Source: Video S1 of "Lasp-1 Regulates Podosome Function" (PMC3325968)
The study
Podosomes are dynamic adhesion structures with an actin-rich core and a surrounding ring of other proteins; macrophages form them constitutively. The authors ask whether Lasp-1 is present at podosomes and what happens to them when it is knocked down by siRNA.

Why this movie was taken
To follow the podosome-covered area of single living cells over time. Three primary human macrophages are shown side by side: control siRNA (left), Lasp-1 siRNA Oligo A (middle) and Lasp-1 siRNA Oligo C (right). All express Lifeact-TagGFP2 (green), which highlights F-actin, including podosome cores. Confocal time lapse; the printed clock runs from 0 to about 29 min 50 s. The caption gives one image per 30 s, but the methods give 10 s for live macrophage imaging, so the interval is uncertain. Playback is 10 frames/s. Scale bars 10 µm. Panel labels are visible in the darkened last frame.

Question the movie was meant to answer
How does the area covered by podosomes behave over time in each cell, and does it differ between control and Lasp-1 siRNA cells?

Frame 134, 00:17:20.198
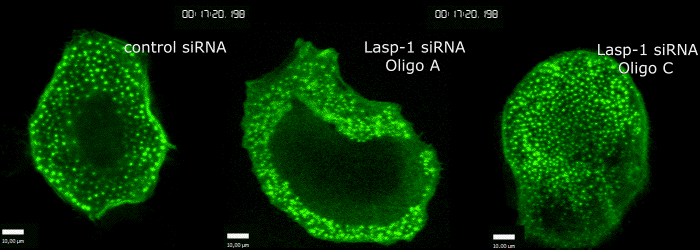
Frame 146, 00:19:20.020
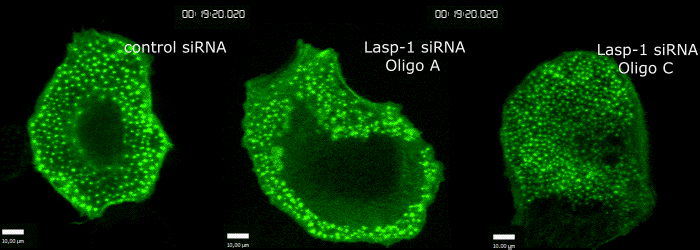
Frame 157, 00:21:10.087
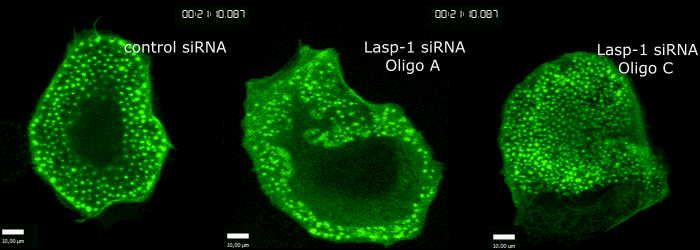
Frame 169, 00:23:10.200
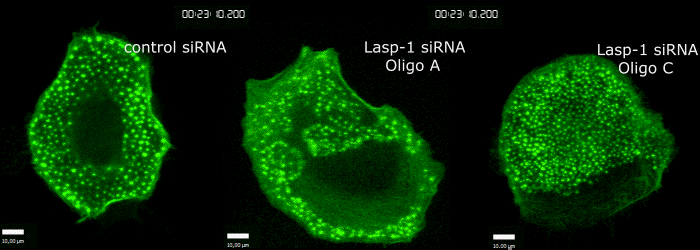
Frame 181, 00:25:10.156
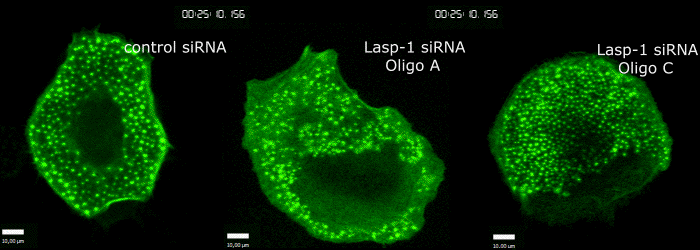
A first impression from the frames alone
A rounded podosome island gains a bright F-actin ring that then fades while its cores remain. The crescent first rounds into a podosome island (about 20-21 min). An F-actin arc then brightens on its interior-facing side and becomes a near-complete ring around several cores by 21 min 50 s. The ring weakens over the next 1-2 min while cores persist inside. Actin is added around pre-existing cores, so this differs from a classical rosette, in which podosomes themselves make up the ring. A local actin wave circling the island, a circular ruffle or a contractile ring could each explain it (inference).

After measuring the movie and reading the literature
Actin arc sweeps outward at a podosome edge
In one of three filmed macrophages, a bright arc of actin, at its fullest a partial ring, moved outward from a patch of podosomes (small actin-rich feet), faded where it stopped, and podosomes were then found in the ground it had crossed.

Podosomes are small actin-rich feet on the lower surface of macrophages. In the Oligo A cell, one of three filmed, they form a belt around a bare interior. The first reader saw an actin ring appear around several podosomes and fade. The event is real: a continuous F-actin band brightens at frames 156-157, peaks at 158-160, is most ring-like at 160-163 and is gone by about 166. Podosomes elsewhere keep their contrast, so it is not a focus change.

The description needs correcting. It is a bulge of the belt, not an island, and does not visibly close. It also travels: the front moves outward from 2.5 to 26 px between frames 140 and 164, then halts, and the band fades as it halts. Few cores were in the crossed ground before frame 158; 6-9 were there by 166-170.

What the movie cannot test comes first: there is no z-stack, no myosin or Arp2/3 image and no second movie. A contractile ring should shrink and gather cores; the front expands and 8 and 6 short tracks show no inward drift. A dorsal ruffle, or a rim of nascent cores too close to resolve, stays possible. A travelling actin front is the best fit, moving radially rather than circling.

Does F-actin arrive before podosomes? In this cell it leads resolvable cores by two frames or more in 5 of 6 advances at the middle threshold, against 0 of 3 in the Oligo C cell. At the high threshold this falls to 3 of 7, and for the ring itself to one frame. Four cores are already present when the band reaches full brightness. The order is therefore suggestive, its length unfixed, and seeding untested. A bright band that later fades was measured in only 2 of 6 advances; one Oligo C advance passes the same index, and pooled data show no overshoot. The small second ring near (311,135) did not pass it.

Nothing links this to Lasp-1: the other knockdown cell does not share the delay, and the control cell has almost no bare ground to invade.

The passages read in the source paper treat such events only as changes in podosome-covered area. Fig. 4A shows this very cell without the ring, and the fixed macrophages in Figs 6, S4 and S5 show no rim around a group of cores. The nearest paper describes radiating F-actin waves during podosome cluster growth in dendritic cells; expanding ventral rings are known in cancer cells, and wave-driven podosome fields have been proposed for osteoclasts. This is one well-resolved new example of a known kind.

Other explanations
Circular dorsal ruffle (about 13%): can expand and fade; against, the band coincides with the in-plane field edge, halts there, and cores occupy its path. Needs a z-stack. 
Packed, unresolved nascent cores forming a rim (about 10%): for, the lag falls to 1 frame at threshold 100 and the rim breaks into beads at 164-168; against, the band is smooth and broad at 158-161 while cores on both sides are resolved in the same frames. 
Contractile ring (about 5%): predicts shrinkage and inward cores; the front expands and drift is +0.37+/-0.16 (8 tracks) and +0.19+/-0.15 px/frame (6 tracks), few tracks, no myosin image. 
Focus, display or splice artefact (about 2%): against, steady contrast elsewhere; the display step at frame 174 is after the event. 
Lasp-1 loss as cause: untested. One cell per condition; Oligo C, also knocked down, gives 0 of 3 delayed fronts, which speaks against a general knockdown effect; the control cell has too few advances to compare (0-1 events).

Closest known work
NEAREST: PMC5062568 (opened), human dendritic cells. Podosome clusters spread radially within minutes with radiating F-actin travelling waves, and clusters move by podosome formation at the front. Same: outward F-actin accompanying growth of a podosome field. Differs: found by image correlation, growth after nocodazole washout; passages read do not describe a discrete, transient bright arc at the field edge. What is left as new: such an arc, unprompted, in one macrophage, with a threshold-dependent delay before resolvable cores. 
PMC4370635 (opened): ventral rosette-like F-actin rings expanding as waves and disassembling within minutes, in breast cancer cells with active ARF6. Same shape and timing; different cell and trigger. 
PMC5550915, PMC5979552 (opened): osteoclast podosome fields have sporadic actin flow independent of core turnover; travelling waves seen and proposed to drive ring formation. 
PMC12111861 (opened): review, circular actin waves in macrophage frustrated phagocytosis on IgG. 
PMC10202956 (opened): radial waves of core height within clusters. 
PMC3206032 (opened): adhesive F-actin waves, 1.6 um/min, in U2OS cells without podosomes. 
PMC5765046 (opened): rosettes in which podosomes form the ring.

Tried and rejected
Ridge test of ring completeness: non-specific, dropped. Strict core linking left 1 track; gap-tolerant tracks used. Automatic speed fit for 156-163 (-0.47 px/frame) invalid, as the edge finder fell into the ring's hollow at 161-162; endpoint radii used. Regular repetition of arcs: later partial arcs at 169-171 and 174-175 are visible but no period was shown. General overshoot at fronts: not found in pooled data, 2 of 6 by event. Automatic event finder merged separate advances into one of over 5000 px spanning frames 101-184, so hand-drawn zones were added. Control cell's 659 arrival pixels shrank to 0-1 events, so it offers no usable comparison. One literature search, on Lasp-1 with actin waves, was refused because the allowance was spent.

